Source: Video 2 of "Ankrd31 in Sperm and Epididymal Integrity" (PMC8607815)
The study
The authors delete exon 4 of Ankrd31 in mice with CRISPR/Cas9 and compare the testis, sperm and epididymis of wild-type and Ankrd31 -/- males.

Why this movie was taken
It is one of two recordings for sperm motility analysis, one presumably from each genotype. The caption does not say which this is; from the file order it is probably Ankrd31 -/-, but this is not certain. Sperm from the cauda epididymis were allowed to swim for 10 min at 37°C in M2 medium, then filmed in real time with a Hamilton Thorne computer-assisted sperm analyser. It is a single panel, 35 frames, with bright objects on a dark background. No fluorescent marker is described. The blue rectangle, red dots and cyan and magenta lines are overlays on the image, apparently drawn by the analyser; the paper does not define their colours. Frame interval and scale are not given, and no clock is printed.

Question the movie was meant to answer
How do the sperm in this sample move, if at all, and how does this compare with the other genotype?

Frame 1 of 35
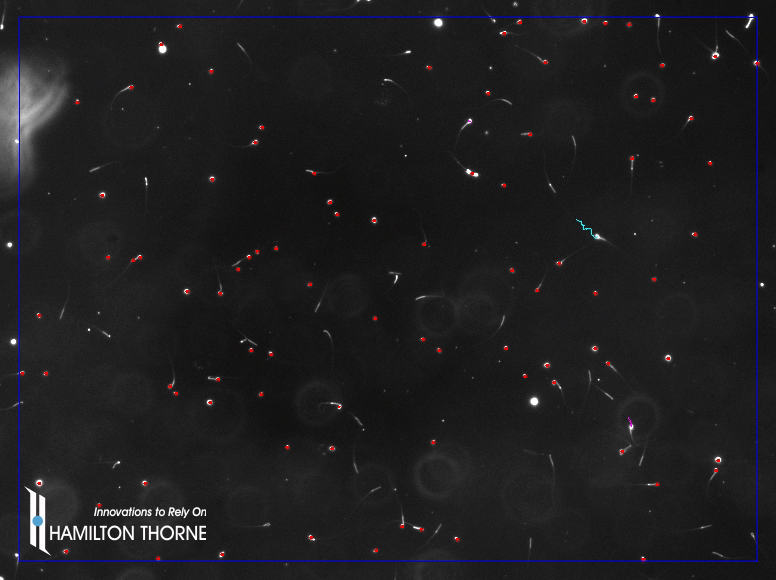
The system is a population of mouse sperm released from the cauda epididymis, where sperm are stored after gaining the capacity to swim. Each normal cell has a hooked head carrying the DNA, a midpiece packed with mitochondria, and a long flagellum. Dynein motors, fuelled by ATP, slide the flagellum's microtubules past one another, and the resulting bends push the cell head first. In other work, ANKRD31 directs DNA breaks to the region the X and Y chromosomes share; its loss kills spermatocytes and, in one null line, left no sperm in the epididymis (PMC10666023). The experiment therefore asks whether any sperm that do reach the epididymis can swim.

This sample is mixed and looks poor. Only about a third of the objects the analyser has marked with a dot show an attached tail; most of the rest are compact and tailless, probably detached heads, shed immature germ cells or droplets. Roughly thirty headless flagella lie among them: a bright, blunt midpiece tapers into a tail with no head at its front. Tailless bodies and headless tails side by side suggest that many sperm have broken at the neck, though the still cannot say when. One still cannot show beating either, but only a few objects carry tracks. The longest, jagged track lies ahead of a sperm whose tail trails behind it, so the analyser has probably drawn the path this cell will take: short and zigzag. Most other marked objects carry only a dot, suggesting they were scored as static.

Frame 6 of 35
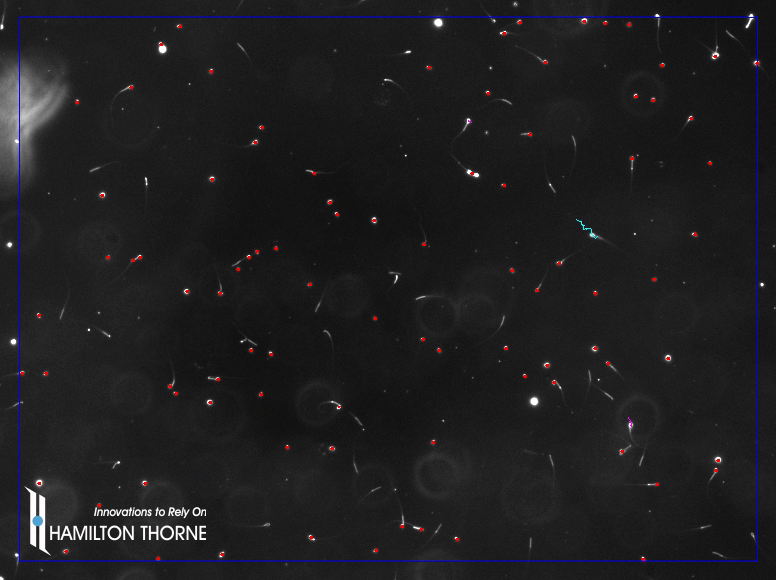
One sperm is swimming under its own power: the cell on the longest track first swings its head aside without gaining ground, then moves head first over roughly a sixth of the path. This supports the earlier reading that the analyser drew the route in advance. Its midpiece bends to one side and straightens again, as expected if dynein is bending the flagellum. Each bend also swings the head, which explains the jagged path. The surrounding cells stay in place, so fluid flow is not carrying it.

Three other sperm in the analysed area are active but hardly travel. The one whose long curved tail reaches toward a bright paired body turns its midpiece steeper while its head stays put. The marked sperm lower in the field creeps forward by less than a head length while its tail curve alternately tightens and opens. A sperm with a curled tail tip, marked only with a dot, begins to flex its midpiece over a nearly fixed head; its flagellum is alive although the cell was probably scored as static. At the edge of the field, outside the analysed area, one more sperm beats strongly and is leaving the view head first.

Nearly all other sperm, including several with attached tails, neither move nor visibly bend, and the headless flagella are still. They may be dead, short of ATP, structurally defective or stuck to the glass; the movie cannot yet distinguish these.

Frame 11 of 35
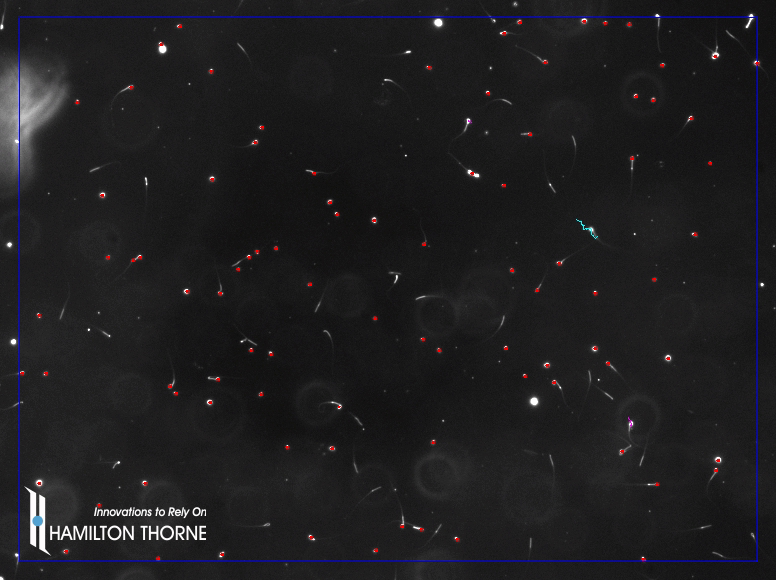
The same sperm keeps swimming head first and is now about a third of the way along its path. Its head crosses from one side of its average route to the other, and its midpiece and tail now curve the opposite way from before, so dynein is driving a full reversal of the bend. Such side-to-side head swings accompany the beat of normal free-swimming mouse sperm too (PMC4354980), so they are not by themselves a sign of weakness.

The sperm with the long curved tail shows the same reversal while held: its midpiece swings back to slanted around frame 9, then steep again by frame 11, a turn of nearly 20 degrees, while its head shifts only slightly. A focus change would not turn the midpiece back and forth, so this flagellum is beating. The sperm with the curled tail tip also flexes one way and back over a nearly fixed head. The lower marked sperm advances by less than a head length again; its head wags and its tail curve changes, so it is beating but gaining little ground.

The sperm at the field edge has left except for its waving tail. The other sperm, with or without visible tails, stay still. Lack of movement remains the rule here, but its cause cannot be read from these frames.

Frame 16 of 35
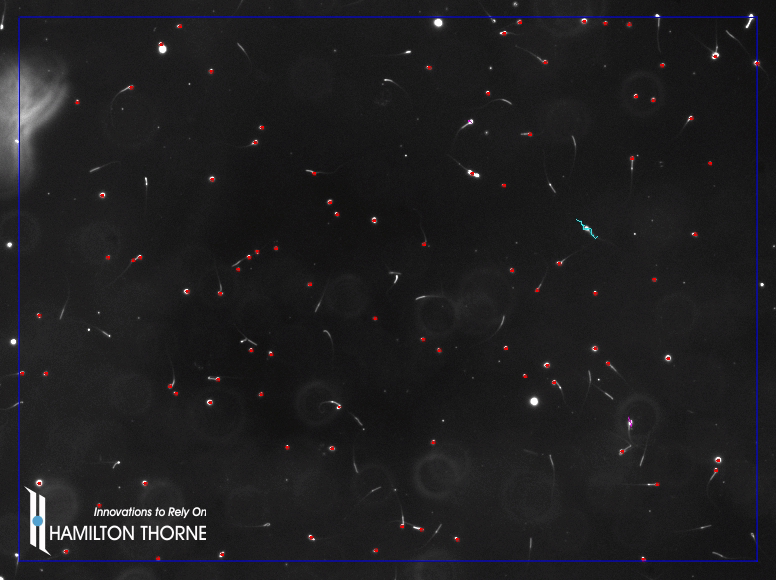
The one progressive sperm keeps swimming, now about halfway along its path. It gains slightly more ground than in the previous interval, and its head again crosses from one side of its route to the other and back to the middle. Its flagellum is therefore still beating and still producing thrust, with the sideways swing superimposed on steady forward progress.

The sperm with the long curved tail continues beating while held. Its midpiece stays steep at frame 12, then swings to slanted by frame 14, and the tail bows into a smoother arc. The steep positions at frames 7 and 12 are five frames apart, so this is one stroke in a repeating cycle rather than a slow bend. The bright paired body near its far end tugs and turns slightly as the tail works, which suggests that the flagellum is attached to it or caught on it. This sperm is active yet its head goes almost nowhere.

The sperm with the curled tail tip keeps rocking, also with a cycle of about four to five frames. The lower marked sperm creeps on by a fraction of a head length. The other cells show no clear bending, so active flagella remain rare here.

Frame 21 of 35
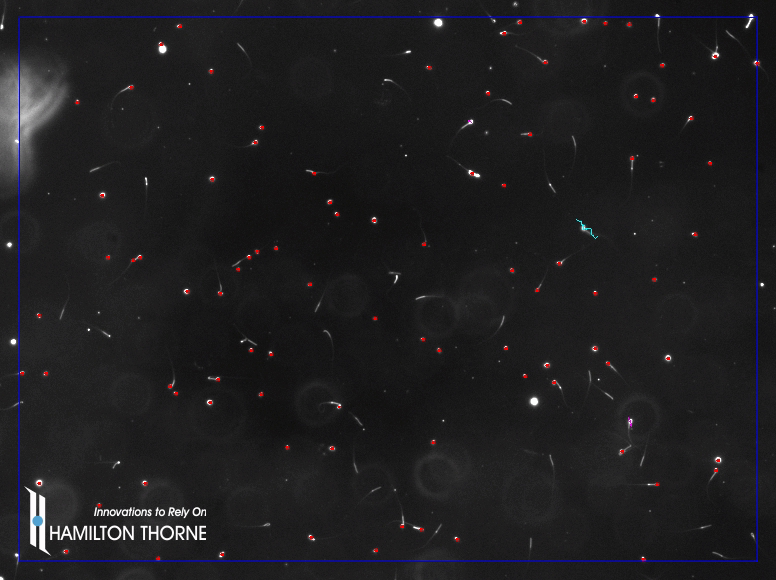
The one progressive sperm keeps swimming, but in this stretch much of its motion goes sideways. Its head makes little headway to frame 20 as it swings to one side of its path, its largest excursion so far, then turns forward again, ending roughly three-fifths of the way along. The midpiece bends with the swing, so one stroke of the beat has mainly turned the head. Other work shows that normal mouse sperm also alternate sideways, non-progressive phases with forward ones (PMC4354980), so a brief stall does not show that the beat is defective.

The sperm with the long curved tail still beats, but with smaller strokes: its midpiece turns only a few degrees back and forth. Its head and the bright paired body stay nearly where they were, so the flagellum remains held.

The sperm with the curled tail tip keeps rocking over its nearly fixed head. The lower marked sperm's head moves forward by a fraction of its own length, continuing its creep. No other sperm visibly starts to swim, and the rest of those with attached tails keep their shape, so active cells remain a small minority in this field.

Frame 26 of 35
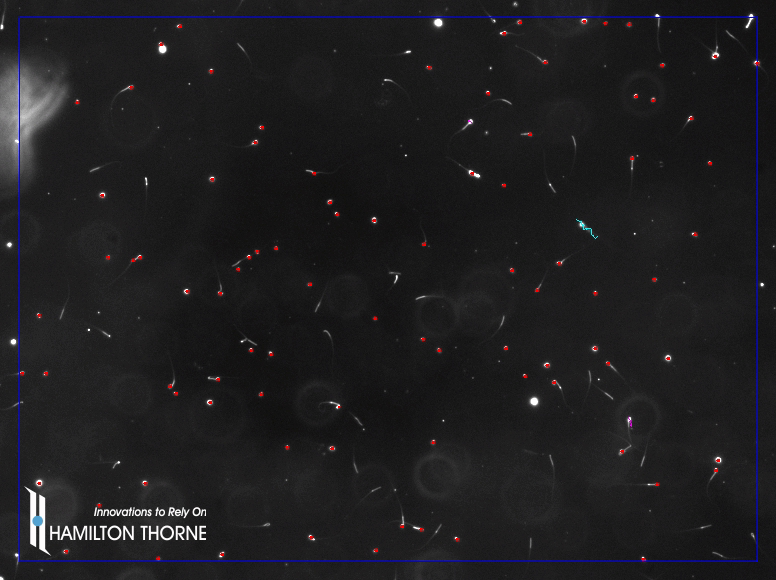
The progressive sperm keeps swimming and regains its forward pace, reaching roughly three-quarters of the way along its path. Its head first recrosses the path to the other side by frame 23 and then settles back onto it while edging forward. The tail is visible behind the midpiece as a bent line at first and then fades, probably by leaving the focal plane. The flagellum is therefore still fuelled and has completed another side-to-side swing.

The lower marked sperm creeps slightly head first, and its midpiece now lies beside the marked path. Its small steps, all in one direction, come from a beating tail. That tail passes the midpiece of a neighbouring cell and crosses the tail of a headless flagellum, which shifts a little with it while other cells stay put. Contact with these neighbours could be holding the sperm back.

The sperm with the long curved tail stays slanted and bowed until frame 25, then its midpiece begins another turn toward steep and the tail takes on an S shape. It is thus starting a larger stroke. The sperm with the curled tail tip keeps rocking. No other sperm starts to move.

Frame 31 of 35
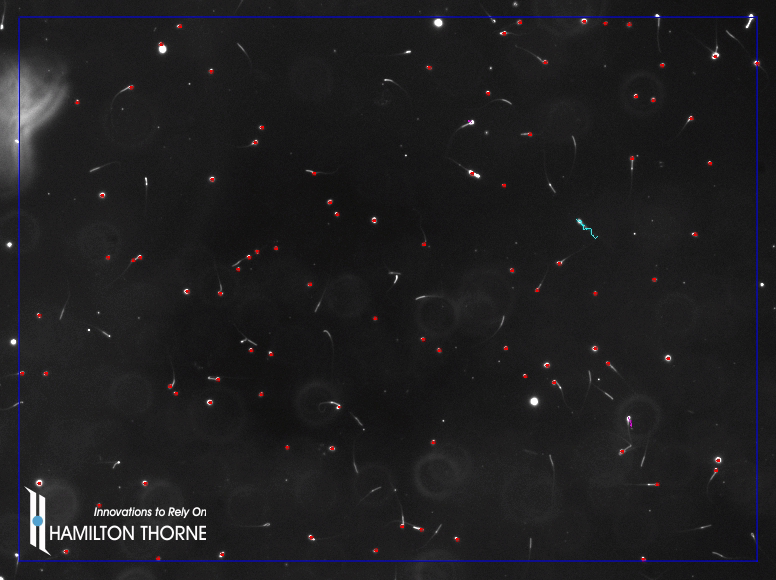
The progressive sperm keeps swimming at about its usual pace, to a little under nine-tenths of its path. Its head makes another sideways swing, farthest out at frame 28, then returns toward the line. This swing comes about five frames after the previous one to the same side, so the head appears to be rocking with a regular beat while the cell gains ground. Its tail is too faint to follow along its length.

The lower marked sperm pauses, wags its head to one side, then steps forward by a fraction of a head length. Continued motion in one direction supports beating against some hold, perhaps the neighbours its tail touches.

The sperm with the long curved tail completes the larger stroke it had begun: its midpiece is steepest at frame 27 and swings back to slanted by frame 30, turning by more than 15 degrees. The tail passes from an S shape to a simple arc. This quick reversal shows an active, held flagellum rather than slow bending. The sperm with the curled tail tip rocks on.

The remaining sperm, including most with intact-looking tails, hold their positions and shapes, and the headless flagella do not beat.

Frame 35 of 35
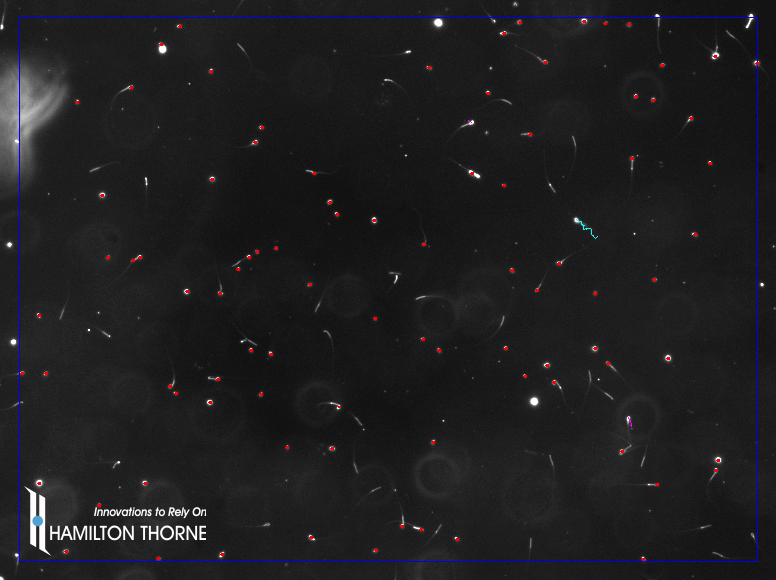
The progressive sperm keeps swimming to the last frame, at least as fast as before, until its head reaches the end of its path. This confirms that the analyser drew the route in advance. Over the whole recording, its net advance is shorter than the visible curved tail of the tethered sperm. A short advance could simply mean a short recording, so it does not show weak thrust: its dynein-driven beat was persistent and its progress fairly steady.

The lower marked sperm holds its place over this short stretch, ending about a third as far from its start as the swimmer. The tethered sperm stays slanted with only slight turns of its midpiece, and the curled-tail sperm still flexes. All three have working flagella but little or no travel. Every other sperm in the analysed area stays still, including many with attached tails, so losing the tail cannot alone explain the immobility. Low ATP, axonemal defects, death or sticking to the glass all remain possible.

This field therefore shows very poor motility: one clear swimmer in the analysed area. The study's other recording shows dozens of swimming sperm in a field of the same size, so the two samples differ strongly. If this one is Ankrd31 -/-, faulty meiosis could probably have led to few or poorly built sperm, but one field of uncertain genotype cannot establish the cause.

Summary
Mouse sperm swim when dynein, fuelled by ATP, slides flagellar microtubules and bends the tail. Here that machinery visibly works in very few cells. The field holds about 85 objects marked with a dot, only about a third with an attached tail, and roughly thirty headless flagella. One sperm advances head first throughout: a third of its path by frame 11, half by frame 16, three-fifths by frame 21 after a sideways swing, three-quarters by frame 26, and the end by frame 35. A second creeps forward about a third as far, its tail crossing two neighbours. A third beats while held near its tip: its midpiece swings steep at frames 7, 12 and 27 and back between them. A fourth, with a curled tail tip, rocks its midpiece about every four to five frames although it is marked only with a dot. A fifth, outside the analysed area, beats out of view in about the first dozen frames. The rest remain still.

Without frame interval or scale, only frame numbers can be given as times, and the swimmer cannot be called slow in absolute terms.

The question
The first half is answered. Most sperm do not move: in the analysed area one swims (frames 1 to 35), one creeps (compare frames 1, 16 and 35), and two beat almost in place (frames 6 to 16 show both). Many sperm with attached tails hold their shape throughout, so motility in this field is poor. The cause of immobility is not shown.

The comparison can be made between recordings, not securely between genotypes. The study's other recording, also 35 frames, shows around fifty swimming sperm, although many immobile ones too. If both were taken with the same settings, this field's one swimmer covered about 70% of the median distance of twelve sperm followed there, near the low end of their range. The large difference is therefore in how many sperm swim. If, as file order suggests, this is Ankrd31 -/-, that fits a loss of motile sperm; one field each cannot establish it.

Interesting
1. Tailless compact bodies and roughly thirty headless flagella lie side by side, whereas the other recording has only a few headless tails. The head-tail joint may be weak, or dead sperm may have come apart in the epididymis or during preparation. A mixture of tailless heads and headless tails is known from mice with one copy of Odf2 deleted (PMC6776547). I am fairly sure of the headless tails, less so that the compact bodies are heads rather than shed germ cells. DNA, acrosome and tail stains, and electron microscopy of the neck, would separate these.

2. Two sperm beat repeatedly while their heads stay nearly fixed; one carries only a dot. Scoring head movement therefore underestimates live flagella, though here by only a few cells. I am confident, because the midpieces swing back and forth while neighbours stay still. High-speed imaging in a deeper, non-stick chamber would test how many are merely stuck.

3. The swimmer's head swings from side to side as it advances, reaching the same side at frames 23, 28 and 33. Normal mouse sperm do this too, in time with the beat (PMC4354980), so this is weak evidence for any defect. An asymmetric beat or drag at the glass remains possible for the larger swing between frames 16 and 21. Tracing the flagellum at high speed in both genotypes, with axoneme electron microscopy, would distinguish these.

